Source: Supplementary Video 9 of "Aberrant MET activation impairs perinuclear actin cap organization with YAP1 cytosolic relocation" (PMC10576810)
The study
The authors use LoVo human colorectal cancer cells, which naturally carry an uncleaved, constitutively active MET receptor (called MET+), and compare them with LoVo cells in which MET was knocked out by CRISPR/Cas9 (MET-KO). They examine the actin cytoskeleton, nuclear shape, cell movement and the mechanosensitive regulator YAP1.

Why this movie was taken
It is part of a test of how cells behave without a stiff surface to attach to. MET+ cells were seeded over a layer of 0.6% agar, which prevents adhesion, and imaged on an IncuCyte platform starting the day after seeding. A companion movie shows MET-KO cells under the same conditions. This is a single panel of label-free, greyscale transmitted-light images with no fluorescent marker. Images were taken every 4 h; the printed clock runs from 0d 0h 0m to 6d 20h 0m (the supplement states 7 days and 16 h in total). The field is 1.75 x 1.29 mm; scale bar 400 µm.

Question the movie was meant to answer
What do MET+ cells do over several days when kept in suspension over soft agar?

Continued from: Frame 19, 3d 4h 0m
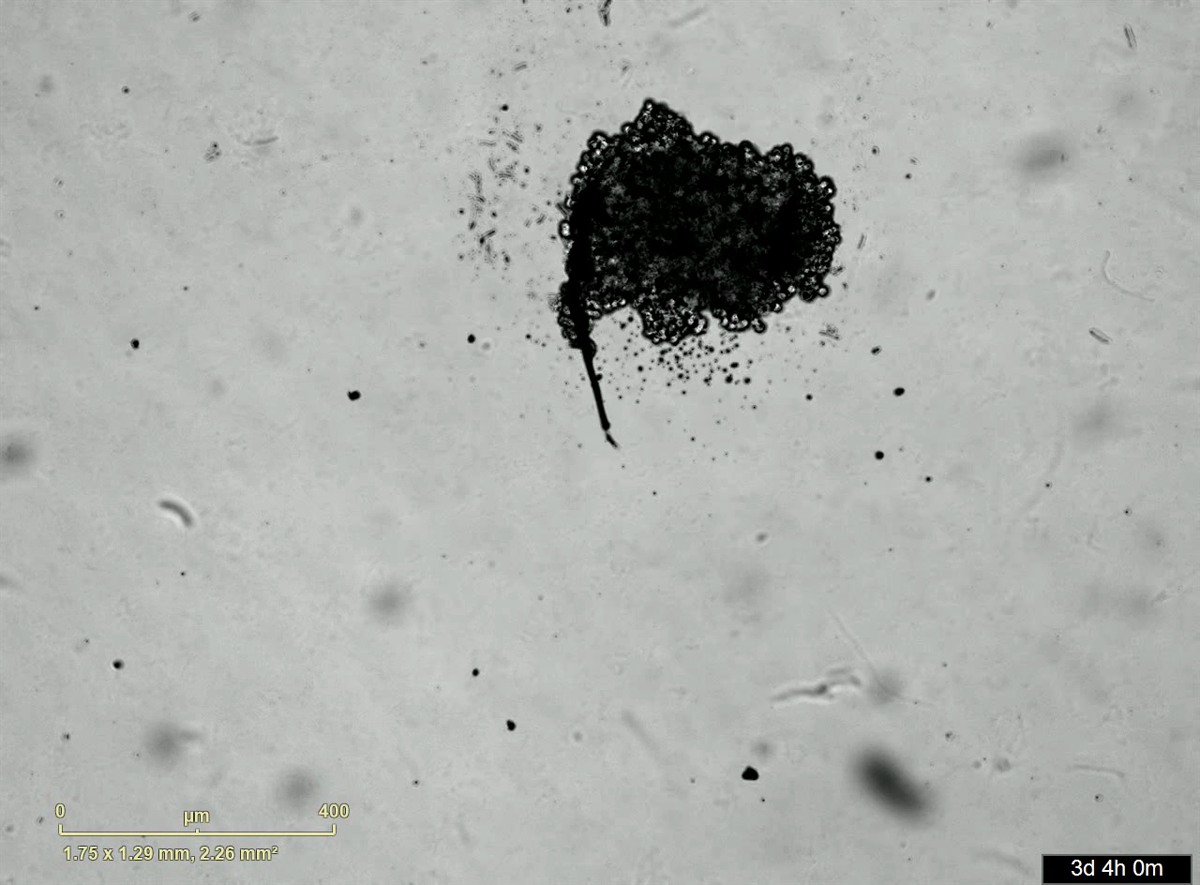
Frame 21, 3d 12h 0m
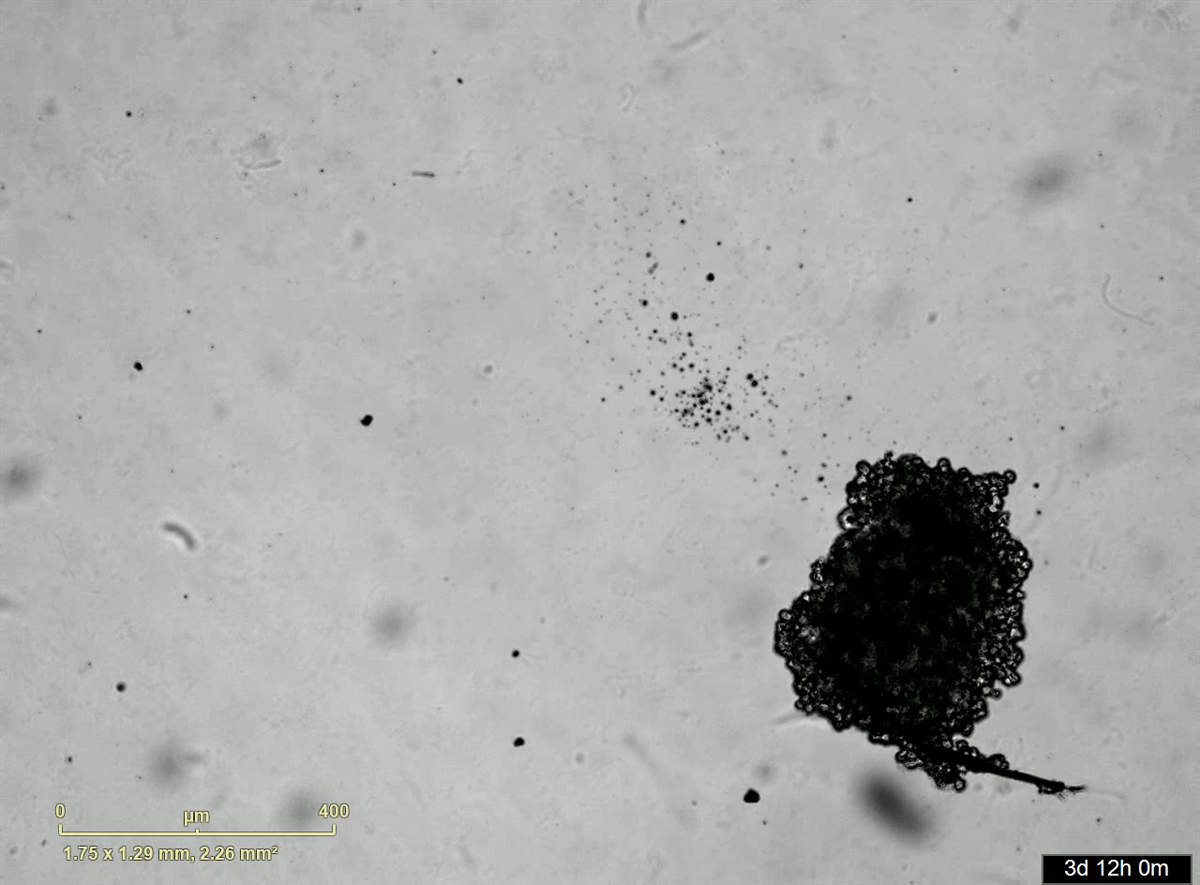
The MET+ aggregate is still enlarging as one body, now about 485 by 365 µm including the cells along the fibre. Its outline grew about 14 percent in 8 h, close to its pace over the preceding 8 h and without any single jump. Continued division, as MET signalling could allow, is the simplest explanation, although turning or flattening may widen the outline too. A lobe opposite the fibre, already evident at 8h, carries cells that are more individually outlined than in the dark core. It may be looser material that docked while part of the mass was out of view, or a loosely packed growing end.

The cells held together while drifting roughly 700 µm after 8h, probably passively. The bud beside the fibre has blended into the flank, and the notch separating them at 8h is much shallower. Junctional tension may be drawing them together, although viewing angle matters.

The particle patch moved only about 50 to 60 µm over the same 4 h, so most of it was left behind on the agar; its exposure does not demonstrate new death.

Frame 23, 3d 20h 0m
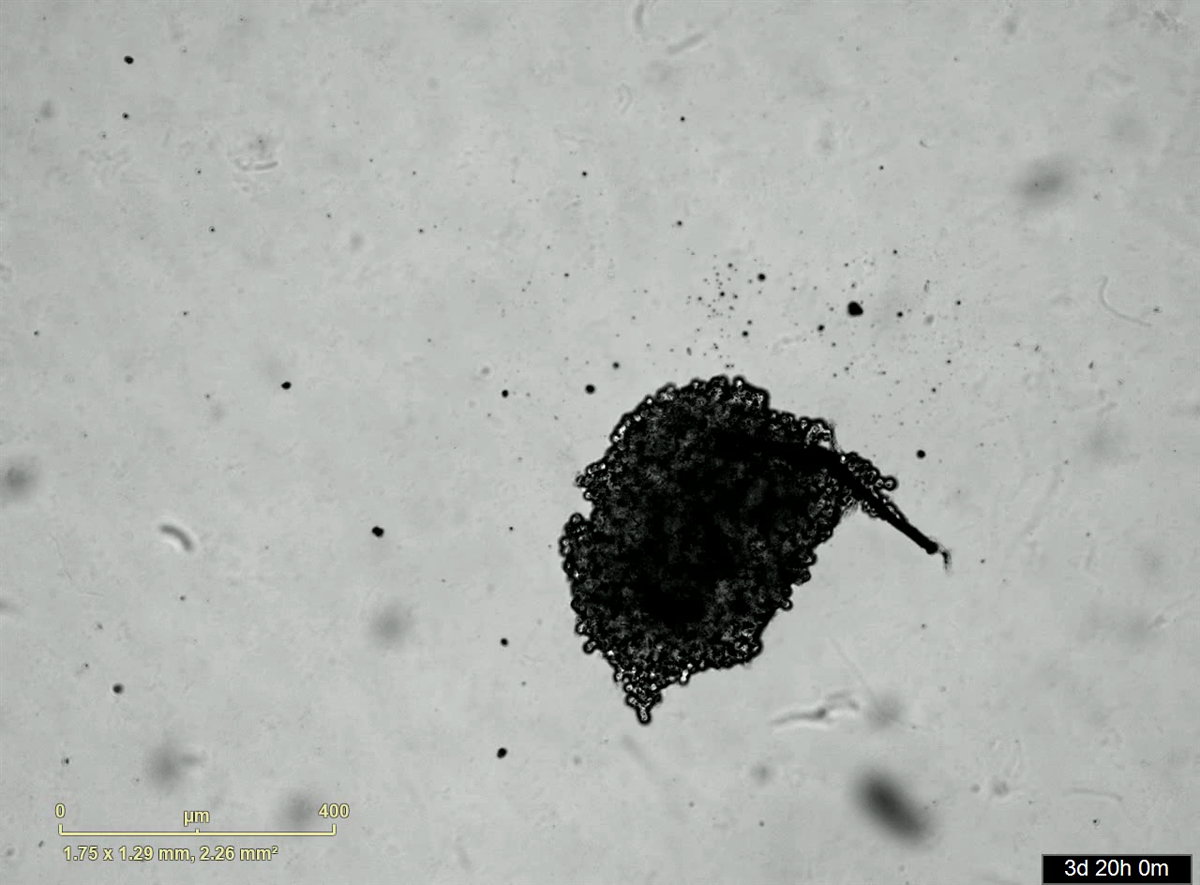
The MET+ cells continue to behave as one surviving tissue without a stiff support, while the body reorients and its outline grows by about 14 percent. It spans about 510 by 385 µm, and more light now passes through its interior, so it is probably also flatter or turned to a thinner side. The widening matches the pace of the preceding 8 h, which fits continued MET-supported growth, but the lighter interior means that part of it here may come from the new face in view.

By 16h, cells and fibre had turned about half a circle together. By 20h the fibre pointed the opposite way relative to the body, so the mass probably rolled over or the fibre pivoted. Cell-cell adhesion held throughout.

A tapered tip of distinct, round cells now extends opposite the fibre, probably a loosely packed corner seen from a new angle. Fibre-bound cells remain unspread.

The particle patch shifted by roughly 75 µm by 16h, so it is only loosely settled. It looks sparser now, partly because the aggregate probably covers some of it.

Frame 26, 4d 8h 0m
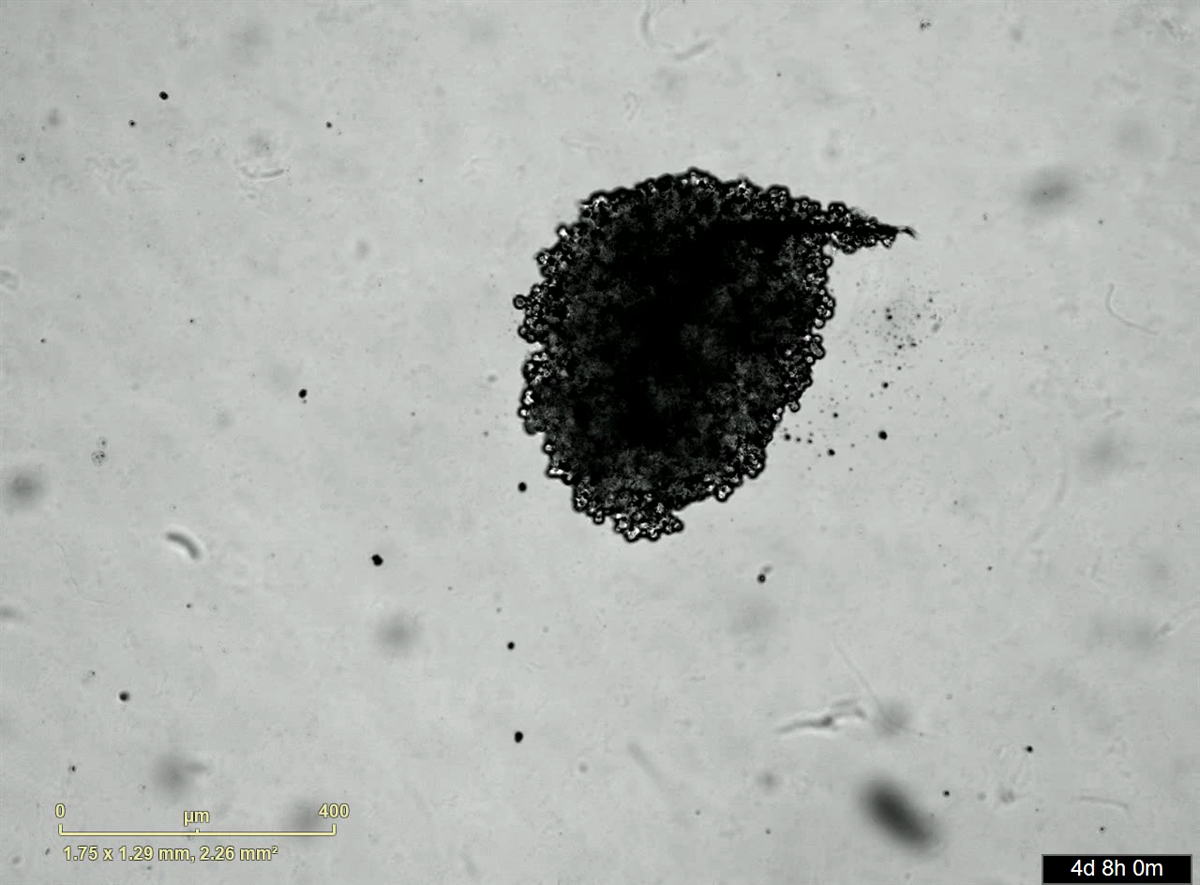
The MET+ aggregate is broadening again while its outline becomes fuller, so growth without anchorage looks more likely than it did at 3d 20h. The body spans about 540 by 460 µm without the fibre cuff, and most of the widening was present by 4h and persisted while cells and fibre swung away and back. That makes viewing angle alone a weaker explanation, although flattening could still contribute. MET-supported division may be adding cells, with a dense core persisting beneath a rim of distinct, round cells.

The tapered tip has become a short, blunt cap and the flank notch is shallower. Junctional and cortical tension is probably drawing loose corners into the mass, although orientation matters.

Rounded cells now reach almost to the fibre's tip, and less fibre projects. The tissue may be enveloping it or pulling it inward, but tilt could foreshorten it. A small clump beside the mass at 4h is no longer distinct; docking, drift or break-up are all possible.

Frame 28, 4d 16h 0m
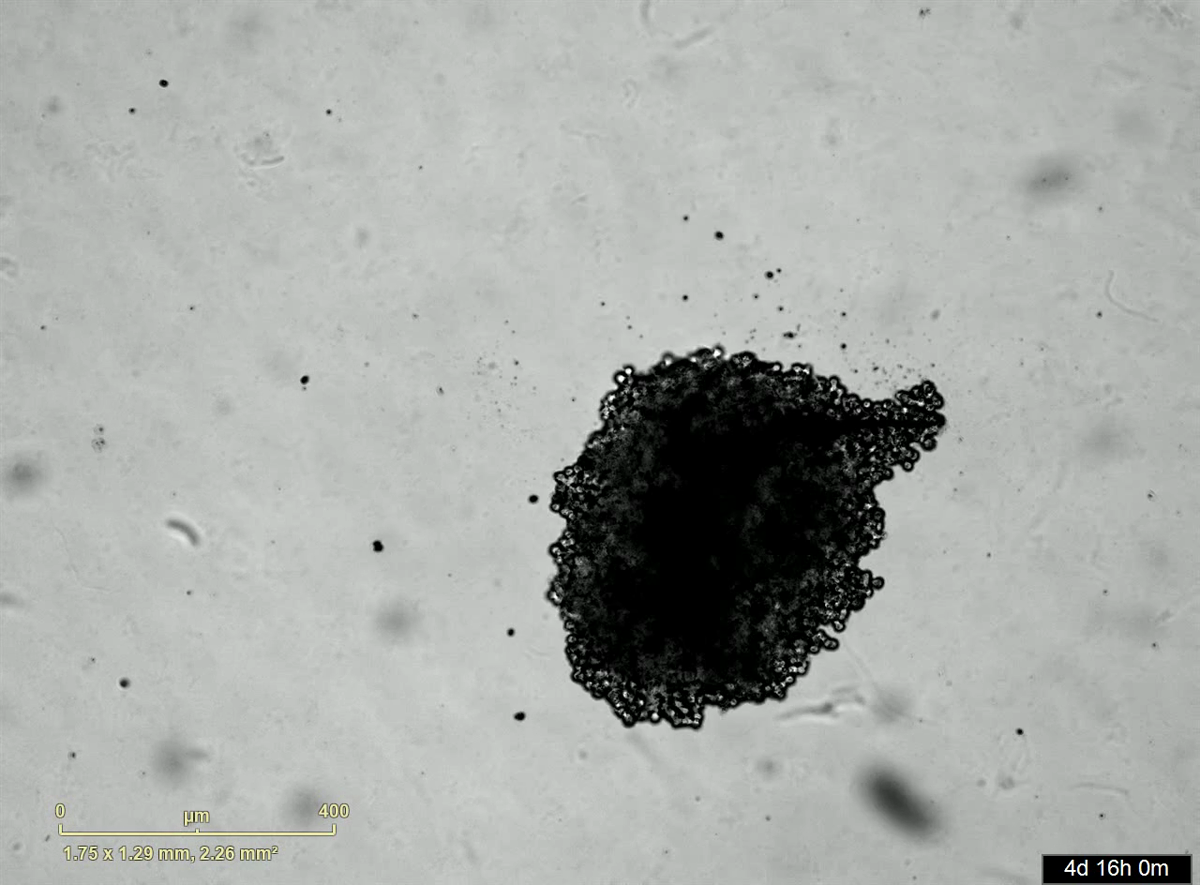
The MET+ aggregate is adding bulk steadily, and its rim cells are covering more of the attached fibre. The body now spans about 555 by 485 µm without the cuff, and its outline is about 17 percent larger than at 4d 8h. Half of that gain was already present at 12h, when cells and fibre pointed the opposite way, and the rest followed as they swung back. Growth in even steps through such turning fits continued division without anchorage, probably MET-supported. The more extensive dark core also suggests extra layers, though tilt, packed dead cells or the buried fibres could darken it too.

The fibre's bare tip still showed at 12h but now carries a knob of rounded cells about 95 µm wide. Four hours is short for division to build that, so cells probably shifted along the fibre or a small cluster docked; a new viewing angle may exaggerate it. Even here, no cell has visibly spread.

The aggregate moved roughly 280 µm, leaving scattered particles where it had rested. These are probably older death products uncovered or stirred up, rather than evidence of new death.

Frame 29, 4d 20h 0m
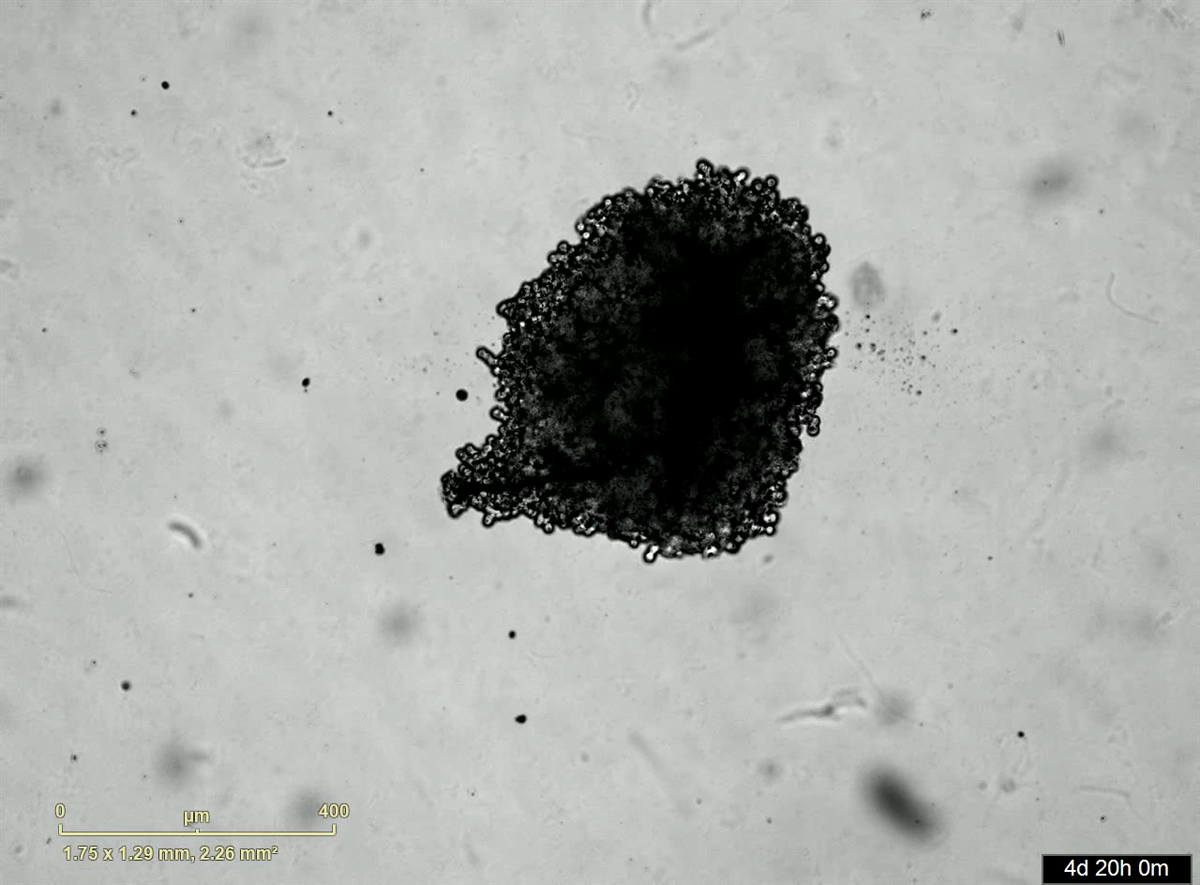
The MET+ aggregate turned without visibly losing cohesion, and this turn offers a fairer test of growth than most. The body rotated about half a circle with its fibre, and the notch beside the cuff moved with them, so it probably swung mostly in plane and shows much the same face. Its outline is now about 580 by 500 µm without the cuff. That small gain fits slow, MET-supported division, although slight tilt or flattening could also explain it.

The knob at the fibre's tip now blends into a tapered cuff, and the outline on one side runs almost straight into the flank. Rounded cells have probably shifted and packed together under junctional tension. Single cells and short stalks still bulge from the rim, so smoothing remains incomplete.

The roughly 265 µm displacement looks passive. Distant settled bodies stayed put while particles near the mass were rearranged, probably swept or covered by it, so they do not indicate new death.

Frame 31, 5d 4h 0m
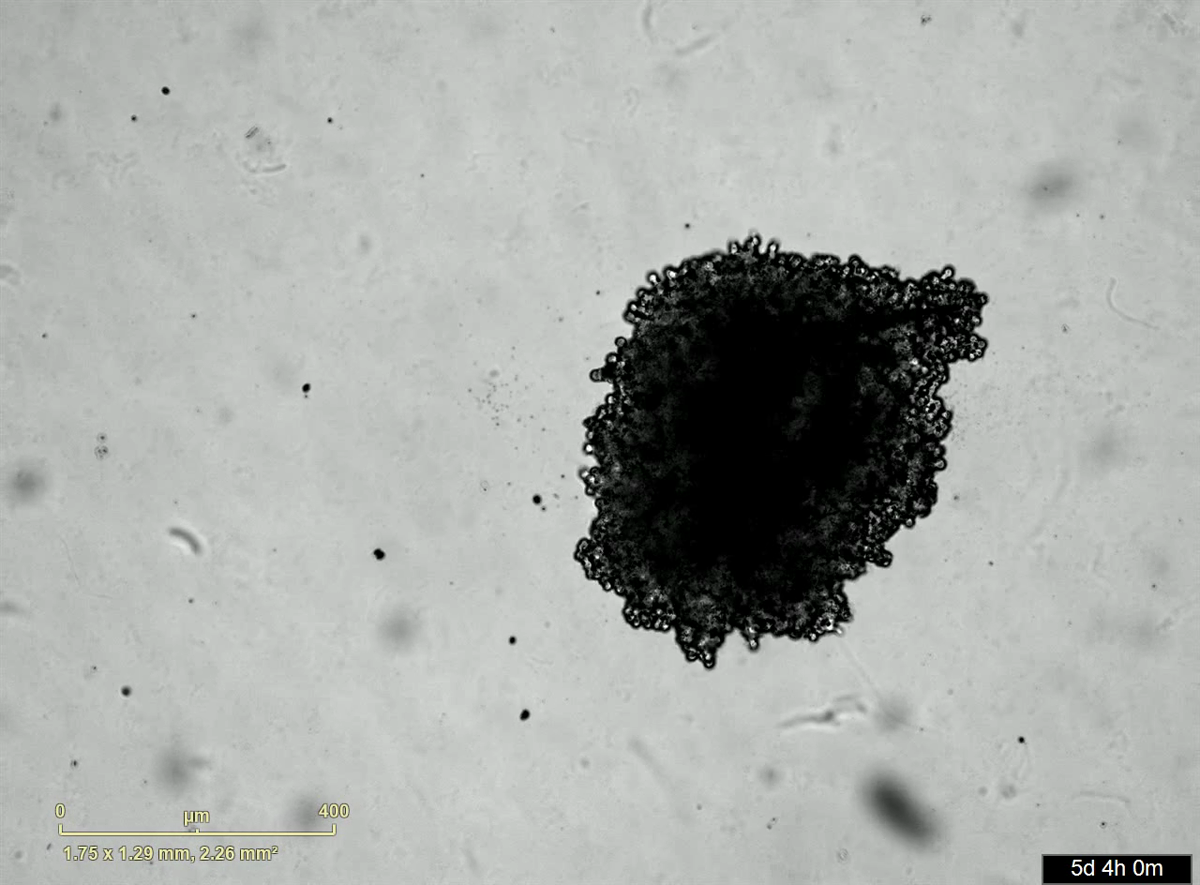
The MET+ aggregate keeps growing without anchorage, and its surface stays rough rather than becoming round. Cells and fibre turned by roughly half a circle, probably passively, while the notch kept its place beside the cuff, so the same face is probably in view. The body measures about 600 by 535 µm without the cuff, its outline is about 12 percent larger than at 4d 20h, and more of its core is dark. Extra cell layers from MET-supported division fit both changes, although slight tilt or packed dead cells inside could contribute.

Opposite the cuff, rim cells form a bud about 70 µm wide, probably where a thinner stalk stood at 5d 0h. Local division, cell shuffling or a small docking clump could thicken it; eight hours is short for division alone.

The cuff is again blunt and broad, so its earlier blending into a taper was probably partly a matter of viewing angle. Its cells remain rounded and unspread.

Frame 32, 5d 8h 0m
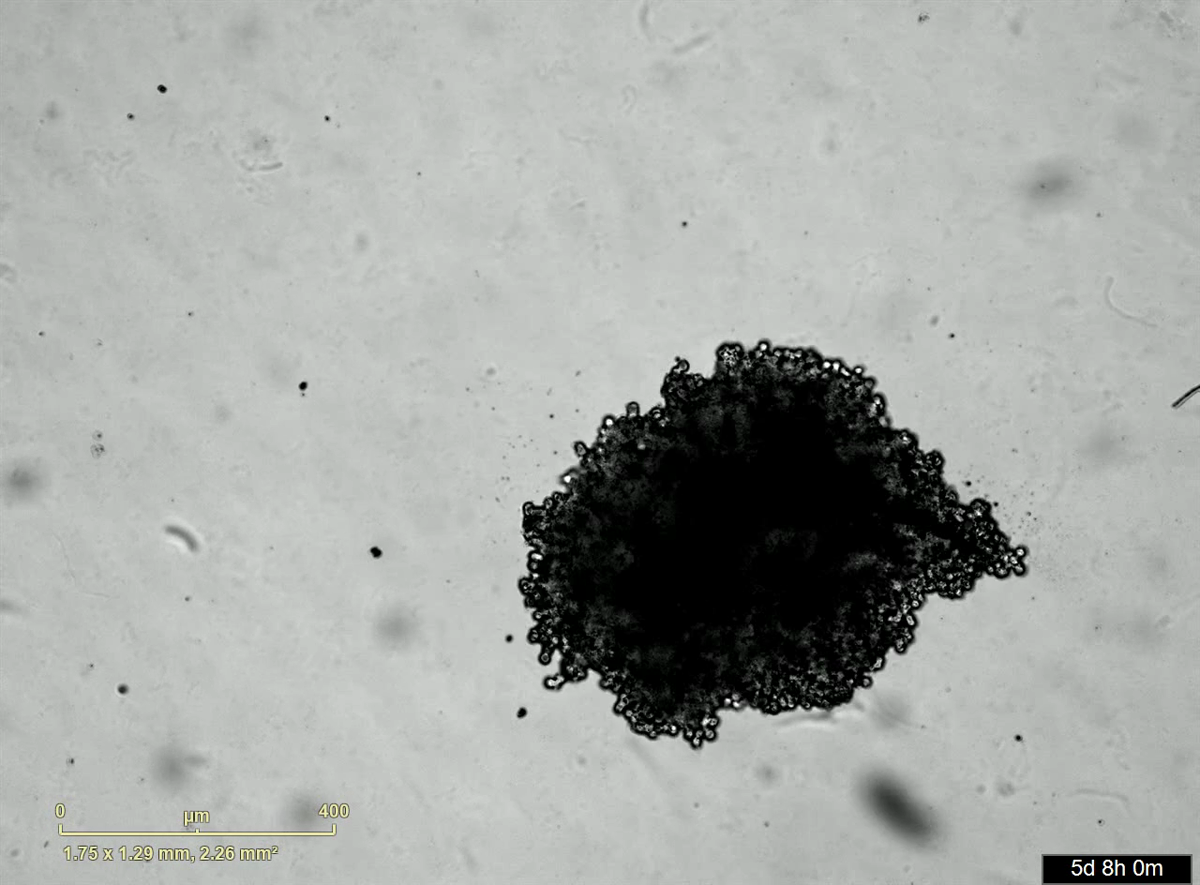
The MET+ aggregate turned as one cohesive body and kept growing over these 4 h. The cuff swung through about 40 degrees, and its neighbouring notch and the blunt lobes swung with it, so much the same face is in view. Along the cuff axis the mass is about 4 percent longer and across it about 2 percent wider, which together give an outline about 5 percent larger. An in-plane turn cannot produce that, and it matches the pace of the preceding day, so MET-supported division is a likely source. The light-blocking core also spread, as extra layers would allow, though packed dead cells would look the same.

The rim is still being remodelled locally. The bud opposite the cuff seems reduced to a narrow stalk, while a small hooked bud now stands on another edge, roughly where a stalk projected before. Rim cells are probably shifting over one another through weak contacts, although slight tilt could mimic this. The earlier thickening of the bud is therefore poor evidence for local division. The cuff has tapered again, and cells on the fibre remain rounded.

